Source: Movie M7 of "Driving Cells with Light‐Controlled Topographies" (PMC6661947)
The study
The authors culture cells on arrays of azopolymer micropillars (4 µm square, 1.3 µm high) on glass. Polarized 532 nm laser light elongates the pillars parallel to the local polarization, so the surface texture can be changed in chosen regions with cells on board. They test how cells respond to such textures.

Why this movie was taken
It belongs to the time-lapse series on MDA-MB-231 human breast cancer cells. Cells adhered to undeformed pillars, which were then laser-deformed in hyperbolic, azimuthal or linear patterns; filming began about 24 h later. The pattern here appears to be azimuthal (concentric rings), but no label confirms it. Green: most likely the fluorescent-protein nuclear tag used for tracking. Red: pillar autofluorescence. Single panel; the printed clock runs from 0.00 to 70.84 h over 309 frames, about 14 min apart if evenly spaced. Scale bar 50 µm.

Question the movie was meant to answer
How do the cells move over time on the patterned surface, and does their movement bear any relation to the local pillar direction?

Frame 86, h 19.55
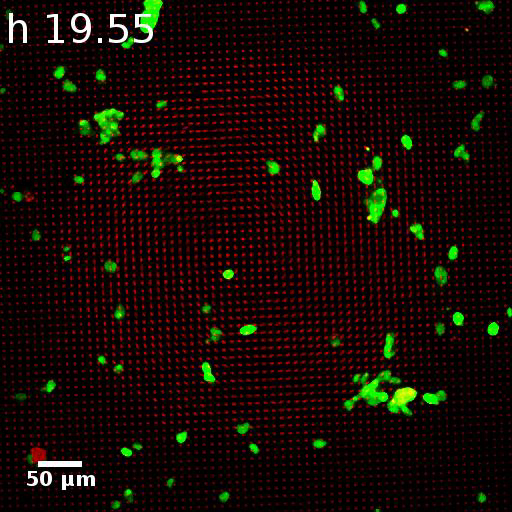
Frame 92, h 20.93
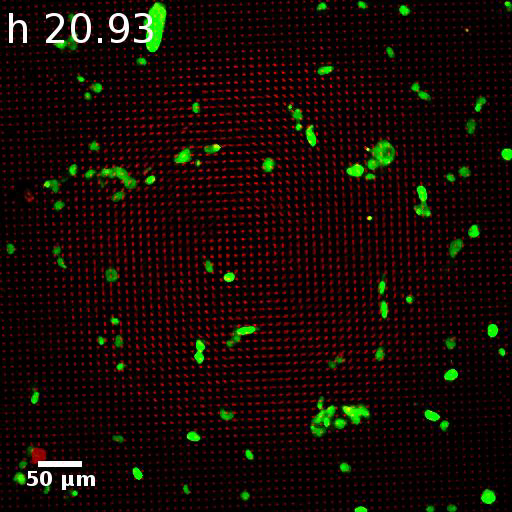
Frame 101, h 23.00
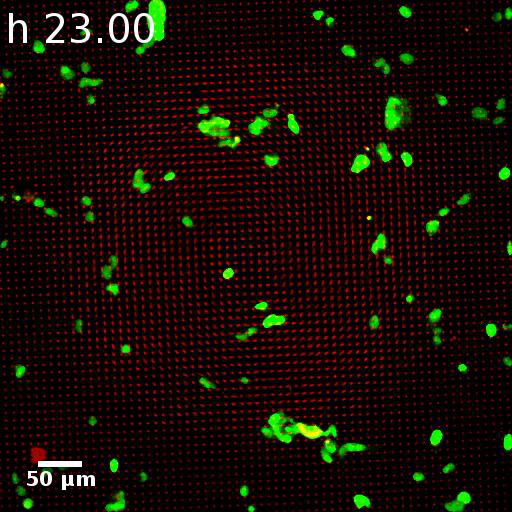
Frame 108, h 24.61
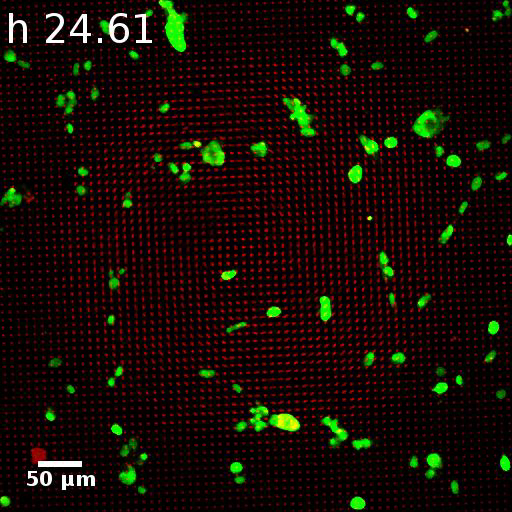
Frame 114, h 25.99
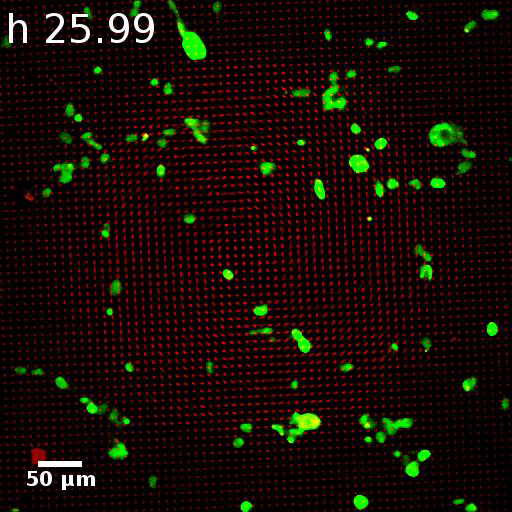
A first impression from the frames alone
A large bright body stays parked on strongly textured pillars for about two days while neighbours stream past. Seen: in nearly every sampled frame from about h 20 to the end, a large bright body lies within a few tens of micrometres of the same place, near the upper fixed speck. Smaller cells climb, descend and pass it. Before h 20 a large bright cell moved up the flank to this place. Inference: if it is one cell, it is a second near-immobile cell, and unlike the central one it sits on well-elongated pillars and was previously motile. It could be a cell that switched from migration to residence, through large size, senescence or polyploidy, a local pillar defect or the speck itself. Identity across gaps between sampled frames, especially h 56-62, is not certain.

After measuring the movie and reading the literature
Large lobed-nucleus cancer cell stays put two days
One breast cancer cell (1 cell, in 1 of 4 movies) with a large, sometimes two-lobed nucleus moved at normal speed, then stayed within about 25 micrometres of one spot for the last 51 hours while neighbours passed, and ended as two bodies side by side; why it stopped is untested.

The residence is real, but it is one cell in one of four movies, and why it stopped could not be tested. Stains, a membrane marker or high-resolution pillar images would be needed. The one available test of cause, whether large nuclei move slowly, came out negative here (n=372 tracks, Spearman -0.04).

What is seen: following every frame from 85 to 309 shows one continuous body, later a pair, not a succession of cells. Before that it climbed the flank at about 15 um/h, ordinary for this field; afterwards it wobbled at 4-8 um/h and stayed within 25 um of one point for 51 hours. Debris specks show the stage did not drift. Its automatic stay of 157 frames is third of 699 tracks, whose median is 13; broken links exaggerate that gap.

The place looks ordinary. Pillars there are elongated like those elsewhere on the flanks; the cell earlier touched the other speck and left. Other long stayers sit right of the pattern here and at the pattern margin in M8. None of the three sister movies shows a large cell arriving on textured pillars and parking. One case cannot exclude a local trap.

The cell looks unusual. Its nuclear mask is about three times the field median, and two lobes appear in several frames before and after it parks, although most frames show a single oval. From about frame 212 it becomes compact and soft-edged, recovers by about 262, turns V-shaped, and opens into two bodies that remain together. The field also dims near the softest frames, so part of that may be imaging. Two clear ordinary mitoses in the movie show under an hour of rounding and condensed plates within a frame; the target shows no plates and opens over about four hours. One control pair also stayed close for hours, so remaining together proves little. I favour a cell with a lobed nucleus or two nuclei (0.5); a clinging pair of cells (0.25) or a failed long mitosis remain open, because the green is saturated.

The source paper's text, Figure 2 and supplement report alignment, not residents. Giant MDA-MB-231 cells moving slowly are published, but those were more persistent, not confined. What is left as new is a single switch from travel to residence: a minor, real observation with no demonstrated mechanism.

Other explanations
1. Doublet of two adherent cells with overlapping nuclei (0.25). For: two lobes early, two bodies at the end. Against: long spells as one smooth oval. Not excludable without a membrane marker.
2. Very long mitosis (about frames 212-262) with slippage or failed cytokinesis (0.12; may coexist with the lead). For: compaction, softer edge, lowest speed, two bodies that stay together about 6.7 h. Against: no plate or anaphase seen, V-shaped opening, lobes present earlier. Saturation limits this, and one control daughter pair also stayed close for at least 15 frames, so staying together is weak evidence.
3. Local trap by speck or pillars (0.08). Against: pillar elongation ordinary for a flank; cells pass the site by eye (their dwell there was not measured); the same cell touched the lower speck in frames 64-76 and left; a resident also sits right of the pattern. For: it is the only resident arriving on textured pillars, so 1 case cannot exclude a trap.
4. Dying cell, phototoxicity or debris (about 0.05). Against: shape changes to the end, no fragmentation. Senescence untested.
5. Turn-taking or stage drift: not supported.

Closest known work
PMC6085392 (opened by passages), nearest: giant MDA-MB-231 cells on collagen; non-giant cells about 57% faster at short lags, giant cells 56% more time in slow mode. Same: line, large slow cell. Differs: 12 h, flat surface, population data, and giant cells more persistent with larger net displacement, the opposite of confinement. Left as new: one cell that changed from normal speed to about 51 h of confinement on a textured surface.
PMC7215480, PMC9960874 (not opened, search extract only): mitotic slippage and polyploid giants in doxorubicin-treated MDA-MB-231.
PMC9957731 (not opened, extract): time-lapse of giant cancer cells, including karyokinesis without cytokinesis.
PMC4696517 (not opened, extract): micropillars confining mitotic MDCK cells.
PMC6661947: source paper, opened.

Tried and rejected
Stage drift. Turn-taking. Size predicts speed: tested and not found in the main movie; weak, non-significant negative trends in M8-M10 (-0.10, p=0.13; -0.26, p=0.057; -0.25, p=0.051). Unusual pillars at the site: not found. Whole-field defocus as sole cause of the softening: unlikely, though field brightness dips near its minimum. Division finder: 120 candidates, 16 inspected, 2 clear mitoses used as controls. Integrated fluorescence as a ploidy measure: not used, saturated. Not measured: dwell of other cells at this exact site or at other specks.

